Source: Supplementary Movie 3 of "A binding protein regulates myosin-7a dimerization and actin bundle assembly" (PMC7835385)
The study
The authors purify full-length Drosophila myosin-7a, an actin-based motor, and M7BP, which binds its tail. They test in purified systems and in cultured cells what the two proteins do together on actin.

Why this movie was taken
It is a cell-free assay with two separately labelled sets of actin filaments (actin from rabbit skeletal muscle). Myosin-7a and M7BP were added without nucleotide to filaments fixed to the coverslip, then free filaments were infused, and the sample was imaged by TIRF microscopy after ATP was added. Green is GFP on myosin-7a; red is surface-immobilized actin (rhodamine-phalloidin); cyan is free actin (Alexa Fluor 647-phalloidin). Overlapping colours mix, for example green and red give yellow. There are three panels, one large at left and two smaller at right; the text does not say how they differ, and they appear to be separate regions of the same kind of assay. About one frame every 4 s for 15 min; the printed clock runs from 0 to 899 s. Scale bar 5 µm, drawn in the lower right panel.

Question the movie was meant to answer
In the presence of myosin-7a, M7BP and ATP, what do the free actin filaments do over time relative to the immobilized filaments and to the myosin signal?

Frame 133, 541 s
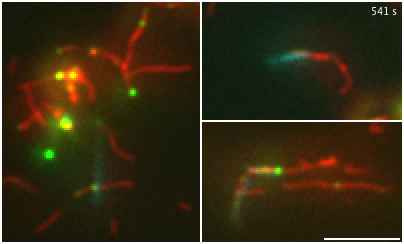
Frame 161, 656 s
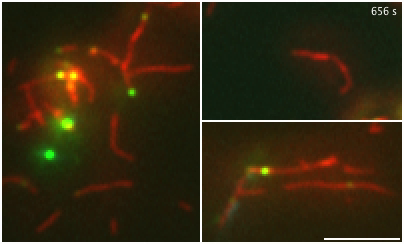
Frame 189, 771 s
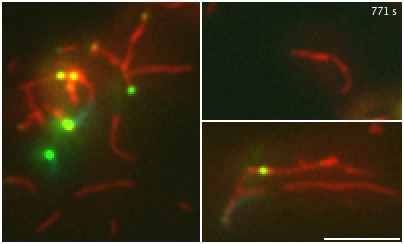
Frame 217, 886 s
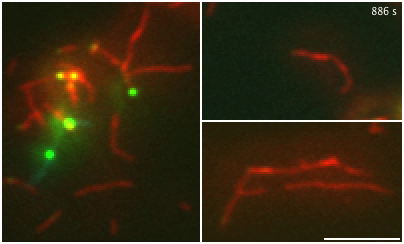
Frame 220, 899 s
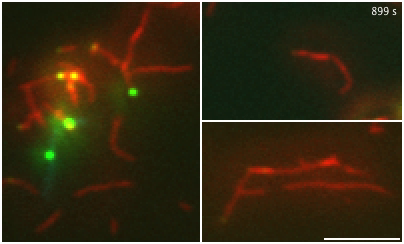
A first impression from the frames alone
Two myosin clusters appear to thread one free filament lengthwise, with no fixed track alongside most of it. Seen: after about 669-677 s a free filament is held at two foci. The arm beside the large focus shortens (about 3.6 to 1.4 µm) while the tail beyond the lower focus lengthens (about 0.9 to 2.7 µm). Inference: surface-held clusters of myosin-7a, perhaps joined through M7BP, act as gliding stations, with heads walking on the free filament itself. This differs from heads walking on fixed actin with cargo on the tail. It would mean the complex can work in either orientation and that clusters move actin without a parallel track. Tilt out of the TIRF field is the main alternative, though it should not lengthen the tail in step.

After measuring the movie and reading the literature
Fixed myosin clumps pass one actin filament through
In one event late in the movie, a loose actin filament slides lengthwise at about 7-10 nm per second past two myosin-7a clumps that stay still, and at one of the two no fixed actin track is detectable underneath.

The tests that would settle the mechanism cannot be run on these files: clusters without fixed actin, M7BP or ATP left out, filament polarity, three-dimensional imaging. What follows is one event in one movie.

Seen. A free filament is caught near one end at the lower myosin focus around frames 150-155 and is held at the upper focus too from frame 165. The arm beyond the upper focus then shortens from 3.6 to 1.4 µm and the tail beyond the lower focus grows from 0.9 to over 2 µm, at about -9 and +7 nm/s. The first reader named still speckles as the refuting result. Marks inside the arm, with the tip removed, move toward the upper focus at about 10 nm/s; two fixed filaments gave zero and an injected 8 nm/s was recovered. Tilt is therefore not the main cause. The filament is traceable between the foci in 47 of 56 frames, so one filament is likely.

Against or weak. The early arm slope is undetermined and the tail is not measurably growing in frames 205-217. The total length falls slightly, and arm and tail do not covary from frame to frame. The marks in frames 185-209 alone are loosely fitted. While the lower focus alone held the filament, the tail did not grow. A third focus held a filament end without passing it onward.

Track. No fixed actin is detectable at the lower focus, but the upper focus sits on fixed actin. Of six bright foci, only this lower one is clear of red. "No fixed track" therefore holds for 1 of the 2 foci. The arm does shorten while it points away from the red clump.

Inference. Stationary foci that slide a filament at this speed are most simply myosin heads walking on it, as in a gliding assay reduced to spots. Which focus drives is open; the upper is the better candidate, with the lower perhaps a passive ring. Two independent gliding stations, a part for M7BP, and function in either orientation are untested. A red-labelled filament withdrawing through the lower focus in the same direction is suggestive, but its speed fit is poor.

Known. The paper reports gliding over a myosin-7a surface at 7.1 nm/s, 3.7 with M7BP, and walking at 7.7. Fig. 4 stops before this event, and the supplement's full text has no such assay. Myosin VI held on glass through its adaptor is already known to glide actin. What is left as new is a single example of passage between two stationary foci.

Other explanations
- Passive lower ring, with the drive at the upper focus on fixed actin (about 35%; compatible with the sliding seen). For: red under the upper focus; no growth with the lower focus alone. Against: the upper focus does not travel, and the arm shortens while pointing away from the red clump. This would remove the "no fixed track" part of the claim for the motor.
- Tilt out of the TIRF field (about 7%). For: swinging, brightness changes, noisy late tail. Against: interior marks approach the focus at constant speed.
- Two filaments (about 7%). For: a small free-actin spot at the upper focus from about frame 120; middle span not detectable in 9 of 56 frames. Against: continuous in 47 of 56, before and after the gaps.
- Flow or diffusion (about 3%): the arm swings in several directions while sliding keeps one direction; flow was not measured.
- Drift or bleaching: rejected, fixed red filaments give 0 nm/s, and fading would shorten both ends.

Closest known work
Nearest, opened: PMC7835385 (source). Same: same proteins, gliding by surface-held myosin-7a, and relative sliding of two filaments. Left as new: 1 example in which discrete stationary foci, one without detectable fixed actin, pass a single free filament from one to the other.
- PMC7948593 (passages read): myosin VI held on glass directly or through its adaptor Dab2 glides actin; so surface-held motor plus adaptor moving actin is known. Differs: other motor, surface coating, no threading between two foci.
- PMC3545444 (passages read): myosin II filaments buckle and break membrane-bound actin; 5% of those fragmenting and compacting actin stay stationary.
- PMC12125552 (passages read): Myo7 speeds, fly about 8, human about 8-22, Dictyostelium about 40 nm/s.
- PMC10646037 (abstract only): membrane-bound Drosophila myosin IC glides actin.
Eight searches gave no nearer result; they match titles and abstracts only.

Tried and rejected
Polar tracing of the red filament end gave jumps and drop-outs; only the broad withdrawal is kept. Path length of its buckle failed (36 µm paths) and was discarded. Frame-to-frame coupling of arm and tail: none, r 0.09. Census for more examples: of 6 bright foci found in the left panel, 5 have red above their surroundings and 1, the lower focus, does not, so the off-track claim has a sample of one. Third focus (y 92, x 132; red 83 v 57): the filament's end piece beyond it is gone by about frame 93, the end then stays held until about frame 109 and is released; no threading outward, and neither clean support nor clean contradiction. Marks were not tracked in the dim tail or middle span.

